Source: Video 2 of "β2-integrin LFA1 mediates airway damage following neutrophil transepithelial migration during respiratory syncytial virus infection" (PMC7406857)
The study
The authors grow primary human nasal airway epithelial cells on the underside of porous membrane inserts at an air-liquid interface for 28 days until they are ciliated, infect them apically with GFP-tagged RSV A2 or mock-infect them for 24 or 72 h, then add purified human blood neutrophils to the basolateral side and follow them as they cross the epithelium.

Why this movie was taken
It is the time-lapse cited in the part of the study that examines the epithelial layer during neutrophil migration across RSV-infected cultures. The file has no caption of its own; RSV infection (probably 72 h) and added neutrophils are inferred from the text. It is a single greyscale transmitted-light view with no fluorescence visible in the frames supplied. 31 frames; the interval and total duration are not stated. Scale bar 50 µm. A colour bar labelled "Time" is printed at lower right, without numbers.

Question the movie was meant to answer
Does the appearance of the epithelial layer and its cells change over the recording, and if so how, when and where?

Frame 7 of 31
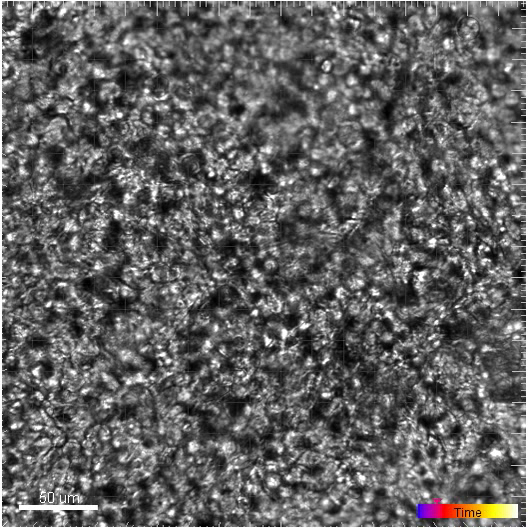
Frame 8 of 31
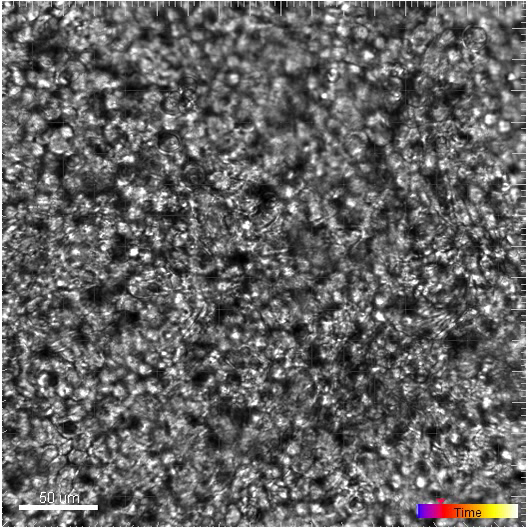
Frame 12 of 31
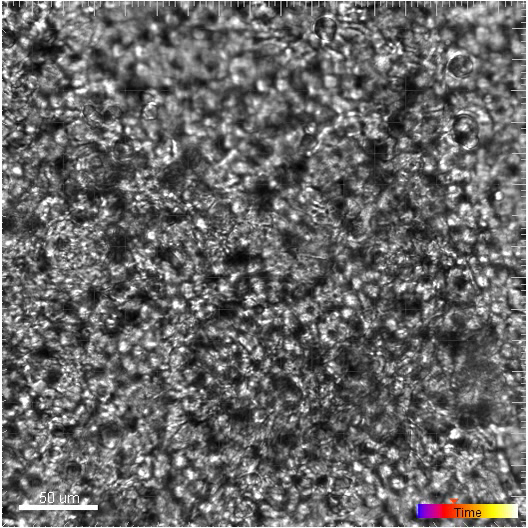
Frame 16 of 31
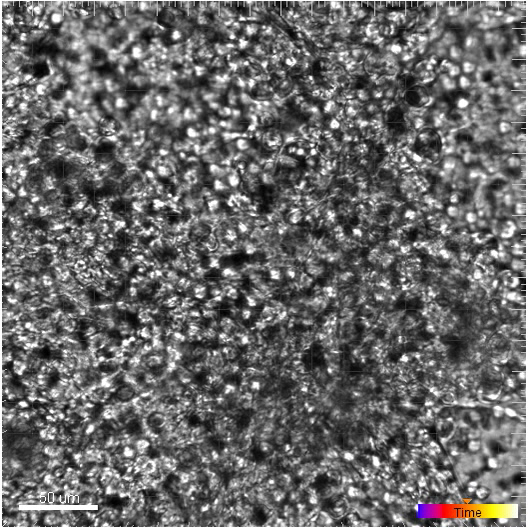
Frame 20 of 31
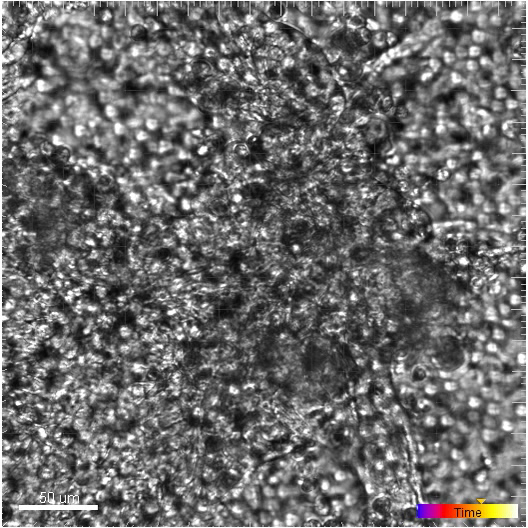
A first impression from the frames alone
Rounded cells gather at the future tear site several frames before the sheet opens there. A loose group of rounded profiles builds up in frames 8-11, while the layer still looks closed. The group occupies nearly the same place over the support as the clearing that sharpens in frames 18-20. The cells then drift left and several end up along the clearing's left rim. The support is almost still after frame 8, so field slide does not create this overlap. Rounded cells near the upper-right edge likewise come before the right-hand opening. They could be neutrophils loosening junctions, epithelial cells rounding up as adhesion fails, or loose cells settling in a dip that is already forming. The notes describe the group and the clearing separately and do not link them.

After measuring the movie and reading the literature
Rounded cells near one later sheet opening
In one movie, round cells appear near one place where the airway cell sheet later opens, but a blurred patch was already beside that place, so whether the cells come before the damage, cause it or only line its edge cannot be told.

The tests that would decide this question cannot be run: there is no neutrophil or epithelial label, no focus stack, no frame interval and no control time-lapse. What follows concerns one opening in one movie.

The airway sheet tears and draws back, and the first reader proposed that rounded cells gather at one tear site beforehand. The cells are real. In frames 10-13 rimmed profiles about 13 µm wide stand in the upper left. After registration on the support, 6 of 12, 5 of 13 and 4 of 8 profiles marked in frames 10, 11 and 12 fall inside the later upper-left clearing, which is 11% of the area. Against all clearings a shift test gives p from 0.024 to 0.060. The marks were not blind and the frames share cells, so this is borderline. Two profiles, both chosen for being easy to follow, drift some 40 µm left.

Whether the layer was closed when they arrived is not settled. A patch without sharp texture lies along the top from frame 1 and covers 39-51% of the future clearing in frames 1-5. That falls to 19% at frames 7-8 and 23-27% at frames 9-11, against 13-15% elsewhere, then rises to 52% at frame 13. The early values may be focus. The later ones mean that the site was close to normal when the cells appeared, with the patch mainly beside it. Many marks lie within 25 px of a patch edge (8 of 13 at frame 11, against 26% of area), but almost none inside it. So the cells may line an advancing margin or may come first.

Video 1, supplied as an example of beating cilia, is the same field at the start, flipped vertically: correlation is 0.84 for its mean image and 0.98 for its first frame. Beat amplitude is about half that of shifted sites at two of three tested future openings (P 0.045 and 0.027), but normal at the third (P 0.83). It is also nearly as weak in the rest of the top strip (177 against 199), so it does not mark this site, and defocus could explain it.

The authors already report epithelial rounding with gaps in this movie and show neutrophil clusters at 1 h and gaps at 4 h on fixed cultures. Related papers describe clustering and detachment. What is left as new is the position and order within one field, and that is weak. Seen: real rounded cells with modest overlap. Inferred, at about even odds: they line the margin of a patch already present. Untested: what the cells are and whether they open the sheet. A labelled focus series from time zero, with neutrophil-free RSV cultures, would decide it.

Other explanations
(1) Epithelial cells round up locally before the site opens: about 22%. For: the authors read this movie as epithelial rounding, and the site is near background in frames 7-11. Against: patch next to it already, no cell label. (2) Neutrophil cluster loosens the sheet there: about 18%. For: published clusters at 1 h and gaps at 4 h, clustering within 20 min in a related model. Against: no marker here; size does not decide. (3) Visibility or focus alone: about 10%. For: image SD rises from 33 to 50 over frames 1-8, so earlier cells could be missed, and rims show best where ciliary texture is absent. Against: rims are sharp, last several frames and move. Percentages are judgement.

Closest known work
Nearest: PMC7406857 (source; passages opened), same movie: reports rounding with gaps, and clusters at 1 h before gaps at 4 h. What is left as new is only the position and order in one field, which is borderline here. PMC7307165 (passages): neutrophil clusters, ZO-1 loss, more epithelial detachment with RSV; not followed by site. PMC11334017 (passages): clusters within 20 min, gaps and loss of infected cells; no cluster-to-gap map in those passages. PMC5557980 (passages): µOCT of neutrophils clustering basolaterally and then breaching, with fMLP or Pseudomonas. PMC5928117 (passages): RSV plus neutrophils increases damage; no time-lapse in those passages.

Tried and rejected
Automatic ring detector: 38-82 detections per frame at score above 0.6, no rise at frames 8-12; it marks pore spots, so it neither supports nor refutes. Fine-scale flow: correlations mostly 0.1-0.3 in frames 9-22, unusable, so tissue motion is not measured independently. First registration script failed. A script that also matched Video 3 to the main movie returned nothing; whether Video 3 is the same field is unknown, its other parts were rerun in a check. Two searches for early marking of opening sites found no direct match. My earlier draft called precedence unsupported; on rereading a check the site was near background in frames 7-11, so I changed it to 'cannot tell'.

